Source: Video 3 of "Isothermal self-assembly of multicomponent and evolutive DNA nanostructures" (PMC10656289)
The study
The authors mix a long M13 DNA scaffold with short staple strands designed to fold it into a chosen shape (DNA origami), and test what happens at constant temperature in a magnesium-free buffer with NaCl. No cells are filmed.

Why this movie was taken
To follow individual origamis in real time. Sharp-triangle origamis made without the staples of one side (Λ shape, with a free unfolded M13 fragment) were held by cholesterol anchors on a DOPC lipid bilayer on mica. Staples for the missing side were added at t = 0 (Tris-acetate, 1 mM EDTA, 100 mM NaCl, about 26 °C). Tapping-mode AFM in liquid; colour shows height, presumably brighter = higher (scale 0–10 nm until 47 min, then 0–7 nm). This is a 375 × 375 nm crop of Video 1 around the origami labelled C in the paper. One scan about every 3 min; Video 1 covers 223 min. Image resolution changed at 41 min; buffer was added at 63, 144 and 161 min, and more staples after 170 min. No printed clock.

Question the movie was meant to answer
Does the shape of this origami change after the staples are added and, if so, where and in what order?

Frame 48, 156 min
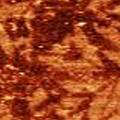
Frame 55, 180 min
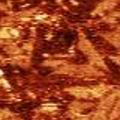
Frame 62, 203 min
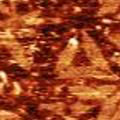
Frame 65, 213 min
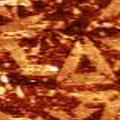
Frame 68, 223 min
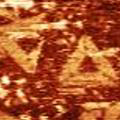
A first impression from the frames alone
The 'snap' may be a prefolded side swinging on a hinge, not a side zipping up in place. Frames: a bar lies along C's base side, parted from it by a dark slit, at 176-200 min. Similar bars were seen at 107-110, 120-126 and 136 min. At 203 min the bar is gone, and a broad straight side rises from the base side's free end and frames the triangular hole. The neighbour shows something similar: a straight wide-angled bar at 210-216 min disappears as a side at the earlier angle returns by 220 min. Inference: part of the side may already be stapled into a bar held at the wrong angle by a few corner links, then rotate into place and recruit the remaining scaffold. One scan would then show a large change without all staples binding in 3 min. Caveats: the bar is shorter than the final side and runs along the scan direction, so some zipping is also needed.

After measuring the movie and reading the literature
Half-built triangle side may swing into place
In one of three DNA triangles followed, a half-built side visibly turned into place over about an hour, as the authors' own figure already shows; in the triangle asked about here, a bar lay at the wrong angle before the side appeared, but no scan caught it turning.

First, what is missing: in origami C no scan shows the bar at an intermediate angle, and with no rotated scan a soft strand swept by the tip cannot be excluded. Turning is seen in 1 of 3 origamis (D), not in C or B.

Origami C starts as two folded sides with a loose scaffold loop. The first reader saw a bar along its base at 176-200 min and a complete side at 203 min, and proposed that a prefolded side swung into place.

The bar is there. In registered scans a strip parallel to the base, parted by a slit, recurs at one place, in 8 of 8 scans at 176-200 min and in 35 of 37 from frame 25 to 61. So it is long-lived. What changes from 176 min is the upper part of the missing side, which empties by 187 min and then reads partly filled, with bright blobs confusing it. Between frames 61 and 62 the upper half rises from 0.21 to 1.14 and the lower from 0.57 to 1.01.

Did the bar move? That is weak. The finished side crosses the slit, so its loss proves little. The spur beyond the base's end drops from 0.56 to 0.02, but it also dipped to 0.07 in frame 57 and something lay there in the first half hour. Above the early baseline the earlier material is about half of the later, so a swing alone cannot make the side. Fresh staples were added after 170 min; their role is untested.

The best support is another molecule. In D a bar off the scan axis turns from 25-35 degrees (frames 34-37) through 45-60 and 65-80 to 95-110 (frames 47-55, one 125), then 120-135 from frame 56; two fits sit at the search limits. In B a side grows from a corner. The first reader's neighbour has one clear frame.

The paper already holds the idea. Fig. 4d plots D with the bar at changing angles and Fig. 4e draws a misoriented prefolded bar tethered by scaffold. The text calls C inside-to-outside; Fig. 4c skips 149 to 237 min, leaving out C's open state and one-scan completion. What remains new is that gap in C and the angle series in D.

My judgement (inference): repositioning plus stapling in C 45%, filling in place 30%, swept strand 20%, arrival from solution 5%. Fast AFM with a rotated scan axis would decide. Side note: the crop spans about 245-250 nm, not 375 nm.

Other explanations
1. Side filled in place by fast staple binding, perhaps helped by staples added after 170 min; the bar absorbed or disassembled (30%). For: about half of the area is new; timing; the finished side overlaps the bar's position. Against: the spur drops in the same scan, though that marker is weak.
2. Soft, partly hybridised scaffold swept by the tip into a scan-parallel streak, then fixed once both ends link (20%). For: horizontal in every average; streaky region. Against: same place with a slit in 8 of 8 scans; D has off-axis bars, but D is another molecule. Untested: no rotated scan.
3. Folded side or fragment arriving from solution (5%). For: the paper reports adsorption during imaging. Against: the new piece fits the gap exactly.
Also considered, as a description rather than a rival: the paper's inside-to-outside growth for C. It fits 50-150 min; it does not by itself explain the emptied upper part at 180-187 min.

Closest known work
Nearest, opened: PMC10656289 (source). Same experiment; Fig. 4d-e already holds the prefolded, misoriented bar that becomes the side, in D. Left as new: the angle series for D, and C's open state and one-scan completion, which Fig. 4c skips. That C used a swing is inference.
PMC11001925 (passages read): simulations in which zipping gives a partly folded precursor that then crystallises; no side hinging in the passages read.
PMC12696799 (passages read): bulk fluorometry of folding cooperativity; no single-molecule geometry there.
PMC12895221 (keyword search only; no match for pathway, real-time, intermediate).
PMC9479157, PMC9268156, PMC4560778: titles and abstracts only. Lee Tin Wah 2016 and Wang 2022 (both cited) were not read, so absence from print is not established.

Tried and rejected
Fixed-box slit and hole scores in C were too placement-sensitive (slit box 0.8 where profiles dip); replaced by row profiles. Slit loss as proof that the bar left: rejected, since the finished side crosses that box. Spur as a late marker: rejected, since something lies there in frames 5-9 and it dips to 0.07 in frame 57. Symmetric-flank angle search in D failed in two of ten groups (0 degrees); the one-flank search, limited to 25-135 degrees, agreed with the averages. Late registration in C is weaker (correlation 0.62-0.86). Origami B, frames 7-22: side grows from the base corner with a thin strip; horizontal streaks near the base in frames 13-15, no swinging bar; by eye only. The first reader's neighbour was not used as support. Not run: other origamis in Video 1. Cannot be run: rotated scan, retrace.

